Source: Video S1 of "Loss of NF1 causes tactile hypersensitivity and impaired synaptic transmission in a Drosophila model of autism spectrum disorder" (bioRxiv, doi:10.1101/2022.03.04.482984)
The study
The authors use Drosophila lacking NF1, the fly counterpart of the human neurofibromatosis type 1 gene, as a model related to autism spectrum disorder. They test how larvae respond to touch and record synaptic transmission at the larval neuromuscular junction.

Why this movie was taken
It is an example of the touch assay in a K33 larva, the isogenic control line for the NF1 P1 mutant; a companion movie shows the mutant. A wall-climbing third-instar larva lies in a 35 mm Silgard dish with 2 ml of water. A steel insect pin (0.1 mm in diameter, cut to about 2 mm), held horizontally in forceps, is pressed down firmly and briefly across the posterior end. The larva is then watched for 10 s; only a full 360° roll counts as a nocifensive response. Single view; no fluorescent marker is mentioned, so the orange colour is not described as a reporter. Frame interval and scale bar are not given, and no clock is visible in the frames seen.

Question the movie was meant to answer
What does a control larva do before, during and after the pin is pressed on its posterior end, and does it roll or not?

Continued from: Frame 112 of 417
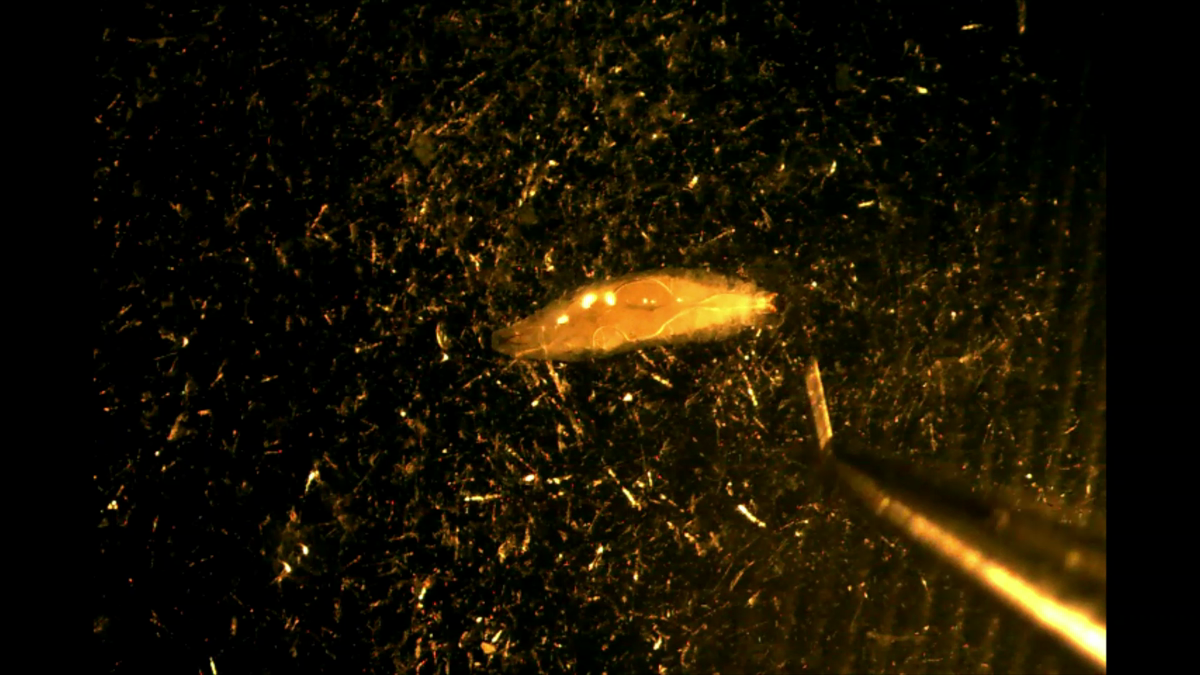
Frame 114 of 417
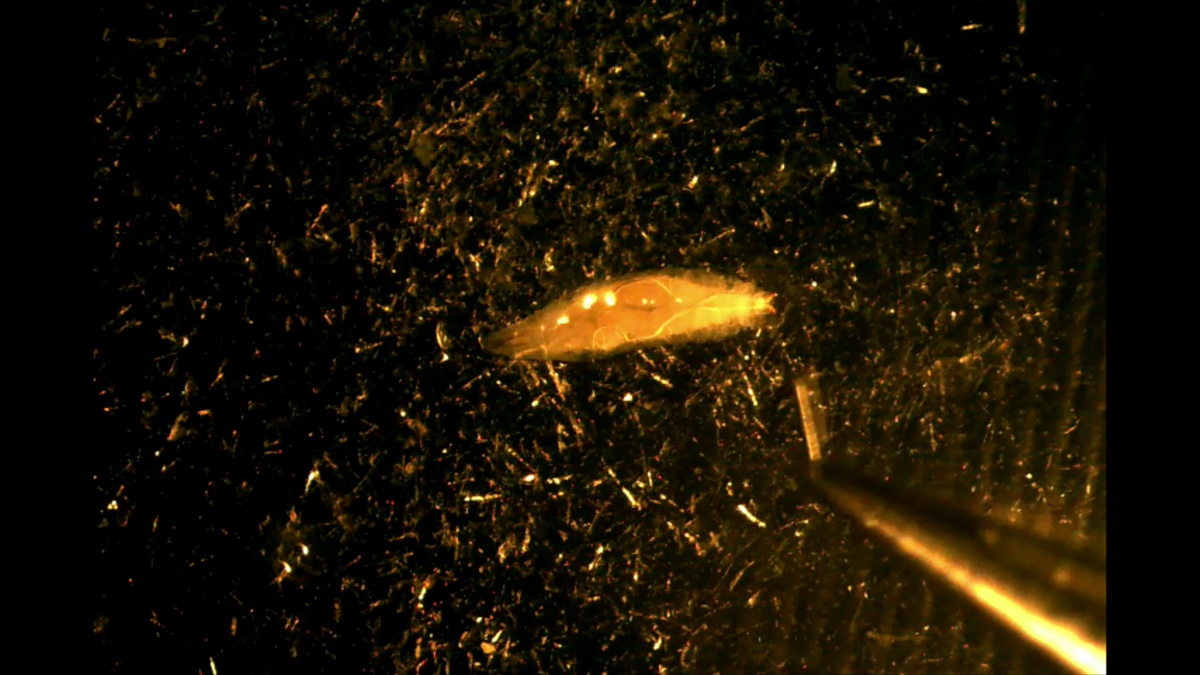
The larva keeps extending its head while the rest of its body stays put, so the motor output now seems confined to the front segments. The head end pushes forward by roughly 3% of body length and tapers further, but the tracheal loops in the mid-body do not shift and the spiracles move only marginally headward. Longitudinal muscles in the front segments are probably relaxing while circumferential muscles there squeeze hemolymph into the tip. The head and the tool both jump in a single step, after a frame that looks like a repeat, so the speed cannot be judged.

In other work, a forward stride starts with the tail, gut and head advancing together, followed by a wave of contraction. Without that coupling, this looks more like a head reach or the last part of re-extension than an escape crawl. The pin is moving farther from the tail, so no new touch drives it, and the unmoved tracheae again show no roll.

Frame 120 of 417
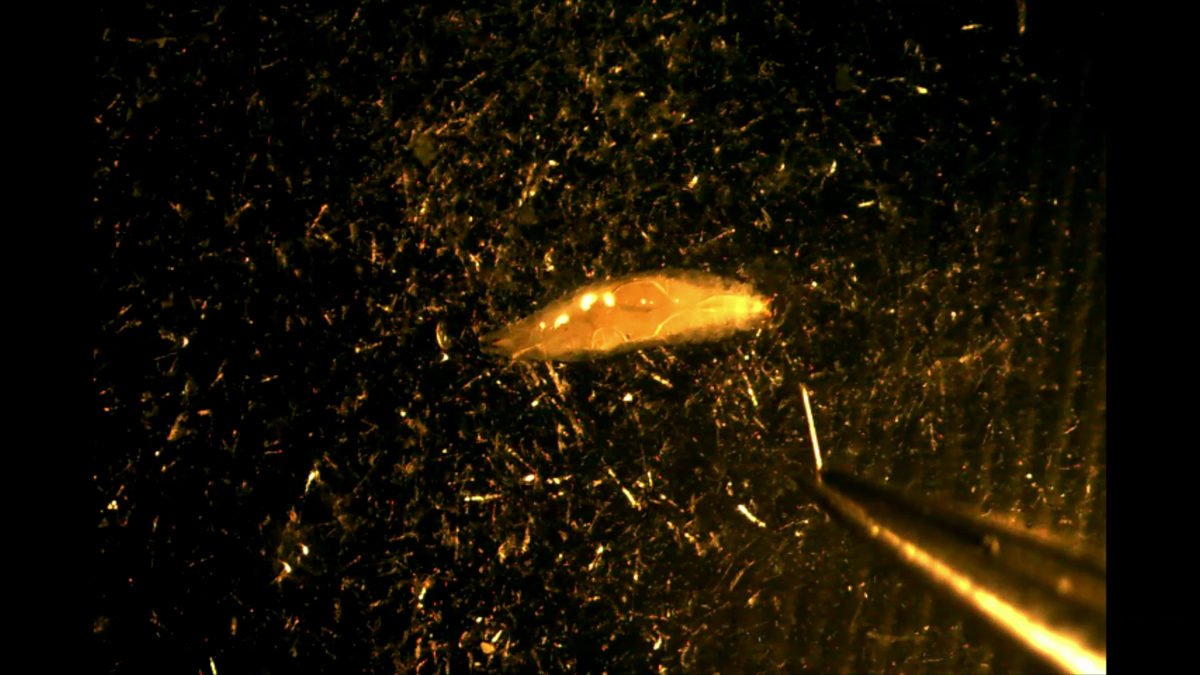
The larva has nearly stopped reaching with its head, while its rear segments continue to creep after it. The head stays close to where the previous extension left it and keeps its taper, so the front segments did not spring back once the push ended. Muscle tone and hemolymph pressure are probably holding that shape, although a fully relaxed body could also rest this way.

The posterior tracheal trunk edges headward by a little over 1% of body length, the mid-body loops move less, and the spiracles continue a slow sideways swing toward the tool's side. These shifts are small but steady and larger than the movement of a resting larva, so posterior muscles are probably still slightly active. No contraction wave travels through the segments, so this is not a crawling stride. It fits late re-extension, with the rear beginning to follow the head, better than escape locomotion.

The pin sharpens into focus beside the larva but remains well clear of the tail, and this change in its height draws no visible reaction. The tracheal loops keep their arrangement, so there is still no sign of rolling.

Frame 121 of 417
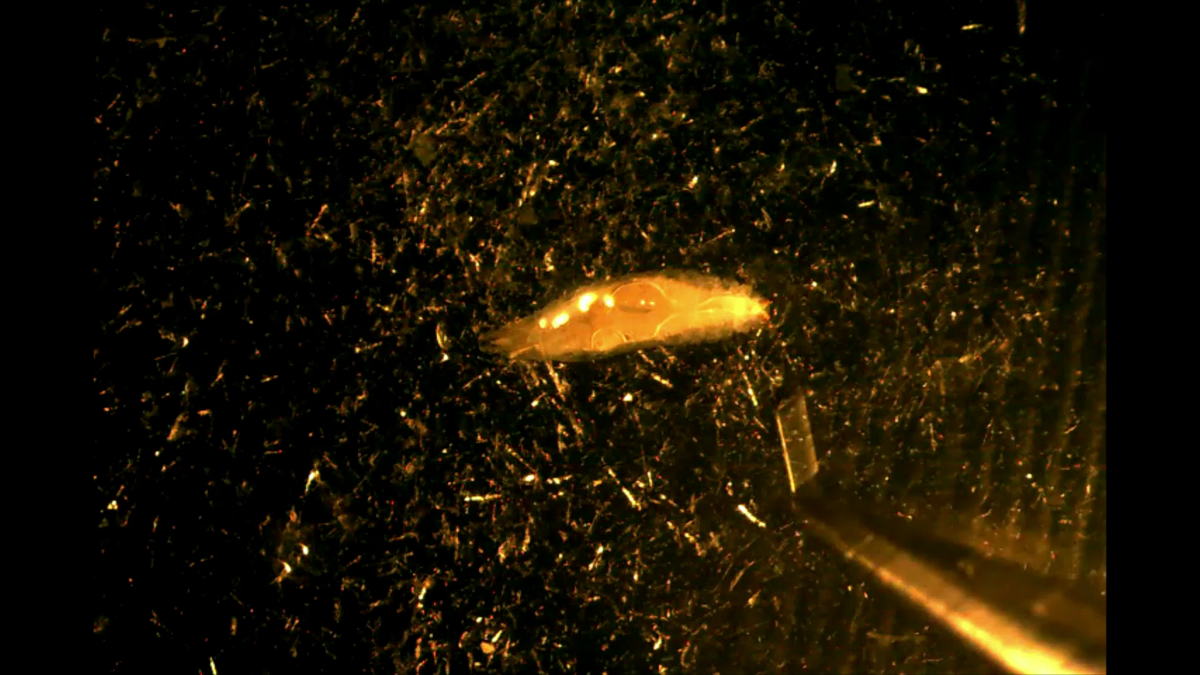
The larva continues its slow rearward-segment creep through this single frame step, with its motor circuit starting neither a clear stride nor a roll. The head holds its reach and the mid-body tracheal loops keep their arrangement, while the posterior trunk edges headward and the spiracles swing sideways by a further half percent or so of body length. The creep seen in the last note therefore goes on, but has not grown into a wave of contraction. The glints on the front segments change slightly, but without a matching change in outline or tracheae they are better explained by a ripple in the water than by muscle activity.

The pin sweeps quickly alongside the animal, smeared by its own motion within one exposure, but never touches the body wall. Such a stroke could push water toward the vibration-sensitive chordotonal neurons. One frame is probably too short to show a reaction, and because the tail was already moving, a continued swing alone would not prove that the larva noticed it.

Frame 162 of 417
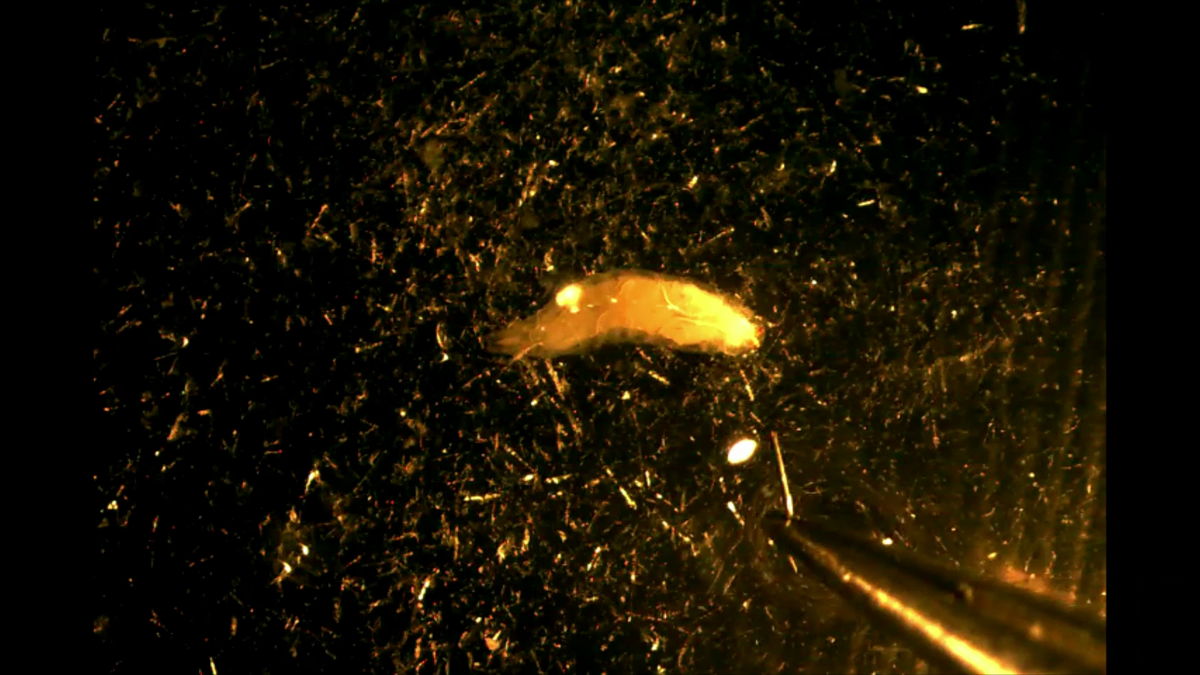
The larva's motor circuit has turned a slow tail swing into a sustained, one-sided bend, the first C-like posture in this movie. The tail keeps drifting toward the pin's side just after the sweep, pauses, and then swings much farther. The mid-body arches away progressively, and the head draws back by about 3% of body length. Longitudinal muscles along the concave flank are probably contracting more strongly than their counterparts opposite.

The swing was under way before the tool touched the water, so contact did not start it. Most of the bend, including the mid-body arch, follows once bright glints mark the pin meeting the surface again. The pin does not touch the larva, so water movement reaching chordotonal neurons could have strengthened the bend, as could delayed activity from the press. Nearby debris moves by less than 1% of body length, so surface distortion cannot explain it.

In other work, a C-bend often precedes rolling, but bending and rolling are driven by separable circuits, and bends can occur without rolls (PMC5869015). Larvae also bend to turn. The tracheal loops are rearranged, which could mean a partial turn about the long axis or just folding. No full roll has occurred.

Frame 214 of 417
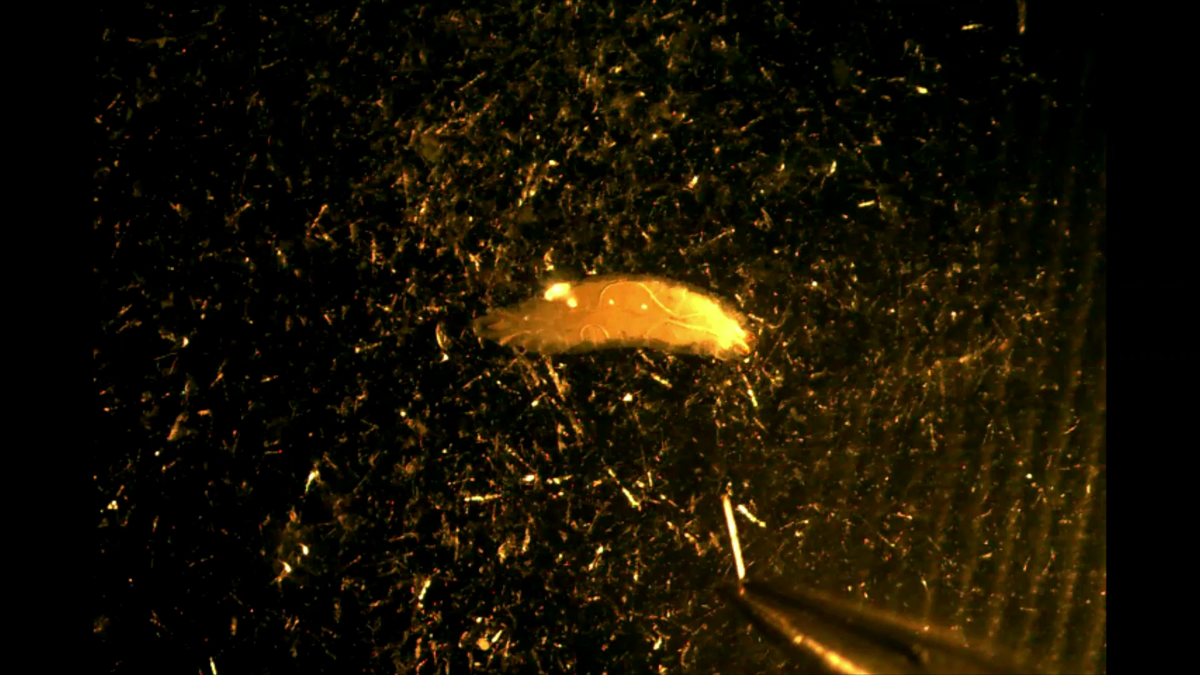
The larva lets its C-bend relax instead of turning it into a roll, so the one-sided motor drive is fading. Its mid-body arch flattens, mostly early in the interval, and the head later swings back toward the body axis, while the tail keeps its swing and even adds a little to it. Longitudinal muscles along the concave mid-body are probably losing tone, while those near the tail hold theirs.

Much of the flattening coincides with the tool lifting out of the water, so loss of a water stimulus or the recoiling surface could have helped. The head also advances by roughly 5% of body length and the spiracles by less than half as much. This slow headward drift shows no distinct contraction wave, so it is straightening with a little re-extension rather than an escape crawl. The pin then backs farther from the tail and supplies no new touch.

The bend now looks more like a turning or postural movement than a prelude to rolling. The tracheal loops become clearer and more widely spread, perhaps through unfolding or a slight axial tilt, but they do not cycle around the body as a full roll requires.

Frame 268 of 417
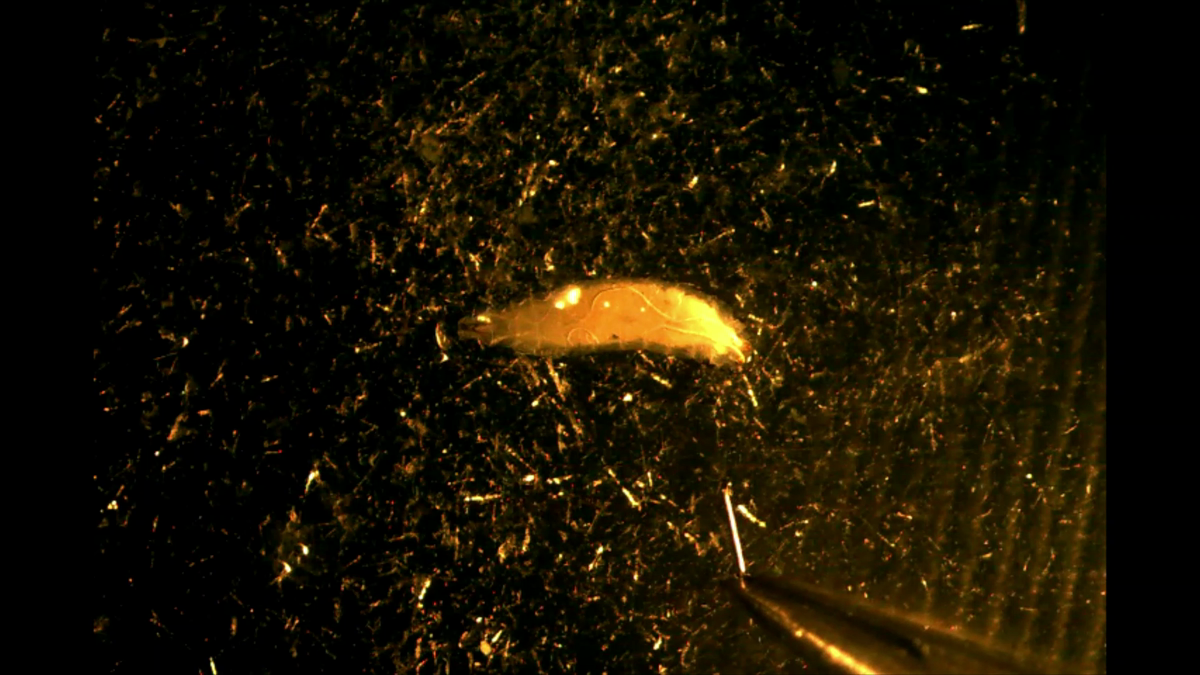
The larva extends its head once more and then settles, still without crawling away or rolling. The head advances by about 5% of body length early in the interval and then holds. Its dark tip, probably the mouth hooks, emerges more clearly as the front narrows. The tail hardly advances, but early on it swings a further 3% of body length toward its concave side before settling, so no contraction wave carries the whole body forward. Longitudinal muscles in the front segments are probably relaxing while hemolymph pressure pushes the head out, much as in the earlier reach, and the tail swing suggests a short burst of one-sided tone at the rear.

The tracheal loops also shift slightly toward the concave flank, and a small dark spot comes into view along that edge while the outline barely changes. Together these suggest a slight tilt about the long axis, supporting the last note's second option, but the shift stops far short of a 360° roll. The pin stays well away, so these movements are probably self-generated, though lingering arousal from the press could contribute.

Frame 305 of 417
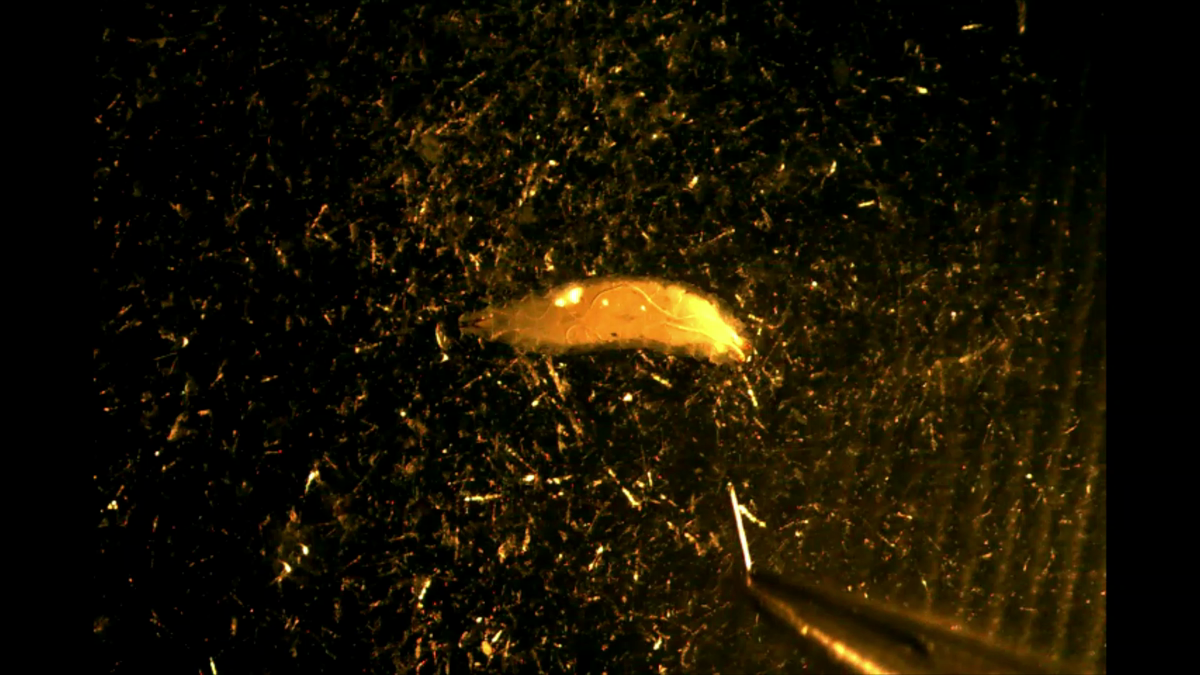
The larva has settled into quiet rest, and its motor circuit starts neither a crawl nor a roll. The head keeps the reach it made earlier, the spiracles stay in place and the tail holds the same mild curve. A steady posture like this probably needs only low muscle tone and hemolymph pressure, without rhythmic bursts from motor neurons.

The tracheal loops change shape slightly inside a nearly unchanged outline, so small muscle adjustments or gut and hemolymph movement may be shifting them. The dark spot near the concave flank remains visible, showing that the slight axial tilt suggested in the last note has neither grown into a turn nor clearly reversed.

The pin drifts a little but stays well away from the body. With no new touch, this continued quiet suggests that any arousal left by the press is not driving escape, and the larva has still made no full roll.

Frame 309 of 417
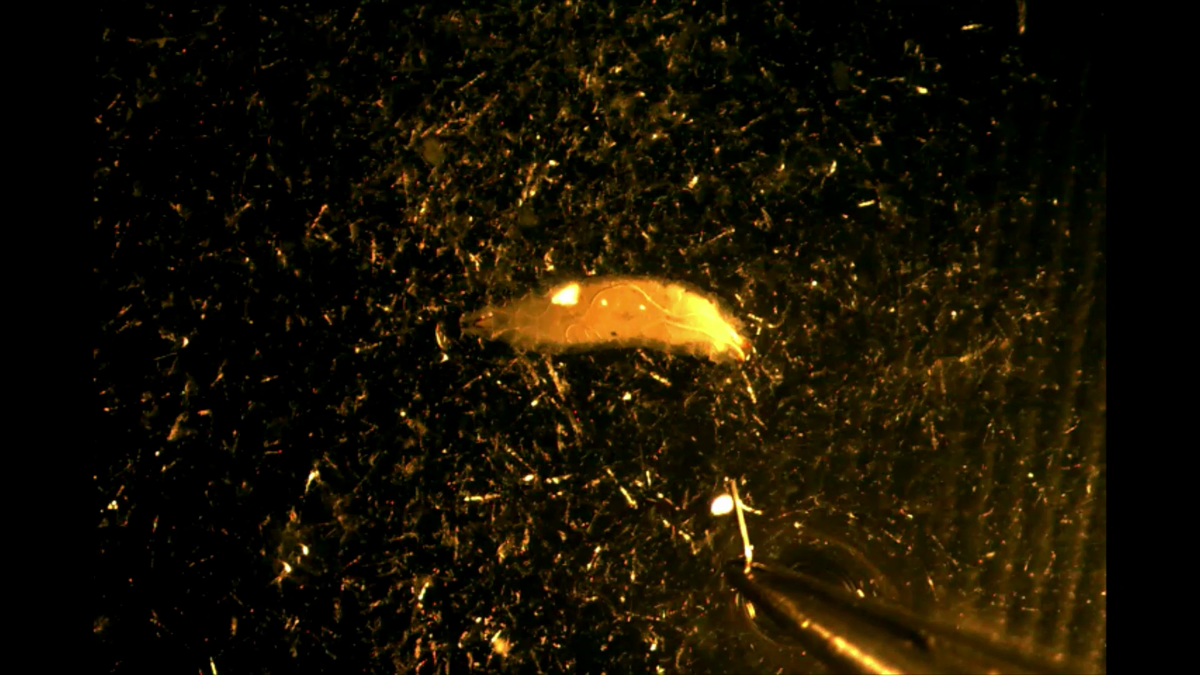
The larva stays at rest as the tool disturbs the water again, so its motor circuit has not yet answered this new, indirect stimulus. Bright glints appear beside the pin in a single step, followed by curved ripple lines around the forceps, so the tool has probably just met the water surface. The head, the spiracles and the mild tail curve all keep their places. The merging glints on the front segments come without a change in outline, which fits a tilting water surface better than muscle contraction.

This resembles the moment before the earlier C-bend, when similar glints appeared around the pin. Ripples could again reach the vibration-sensitive chordotonal neurons, so a new bend would favour water movement as the trigger, whereas continued stillness would weaken that idea. It is too early to decide, because the interval is short and several of its frames look like repeats. No roll has begun.

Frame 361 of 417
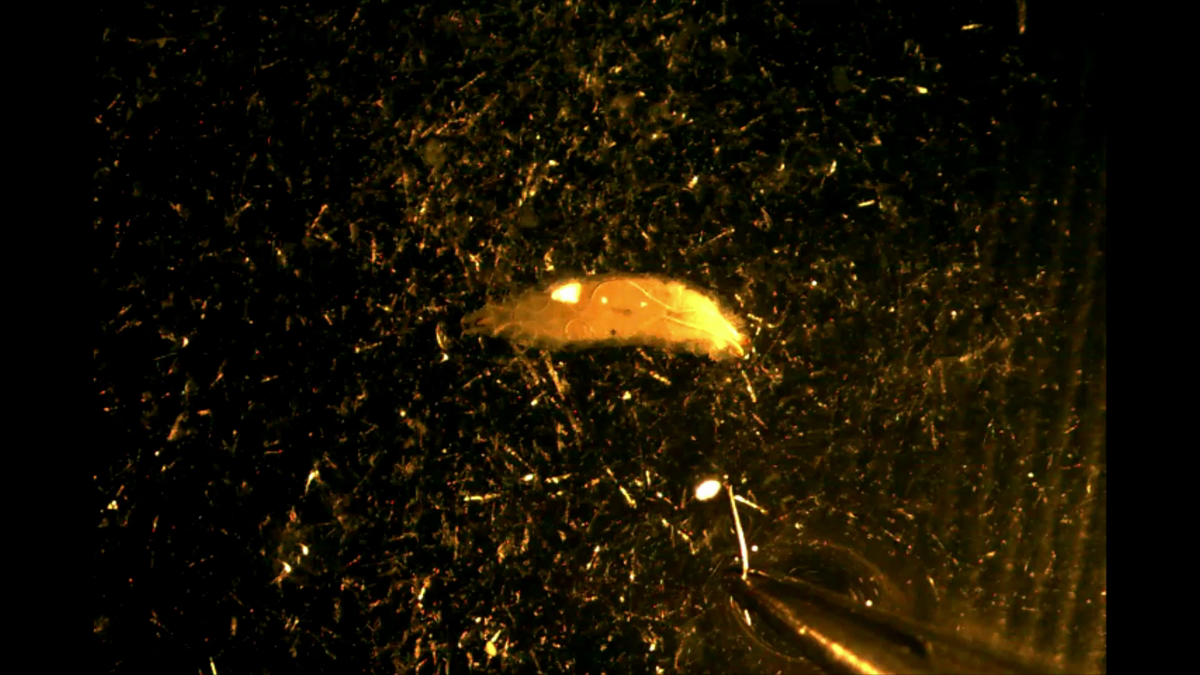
The larva stays at rest throughout this longer wait, so the renewed contact between tool and water has brought no bend, crawl or roll. The head keeps its reach, the spiracles stay almost in place and the tail holds its mild curve. This weakens water movement as a sufficient trigger for the earlier C-bend, making self-generated movement or delayed activity from the press more plausible. The two contacts may have differed in strength, however, and the larva's responsiveness may have dropped.

The curved lines around the forceps persist almost unchanged, so they are probably a steady meniscus rather than the ripples I described, and any flow stimulus may have been brief.

Inside a nearly fixed outline, the tracheal loops keep their shape and drift sideways with the body by less than 1% of its length, while a dark mark between the trunks becomes clearer. It is probably the mark seen there before the bend, perhaps gut contents. Small shifts in muscle tone, gut or hemolymph could bring it back into view, or a slight further tilt, but the spot near the concave flank barely moves, which rules out a full roll here.

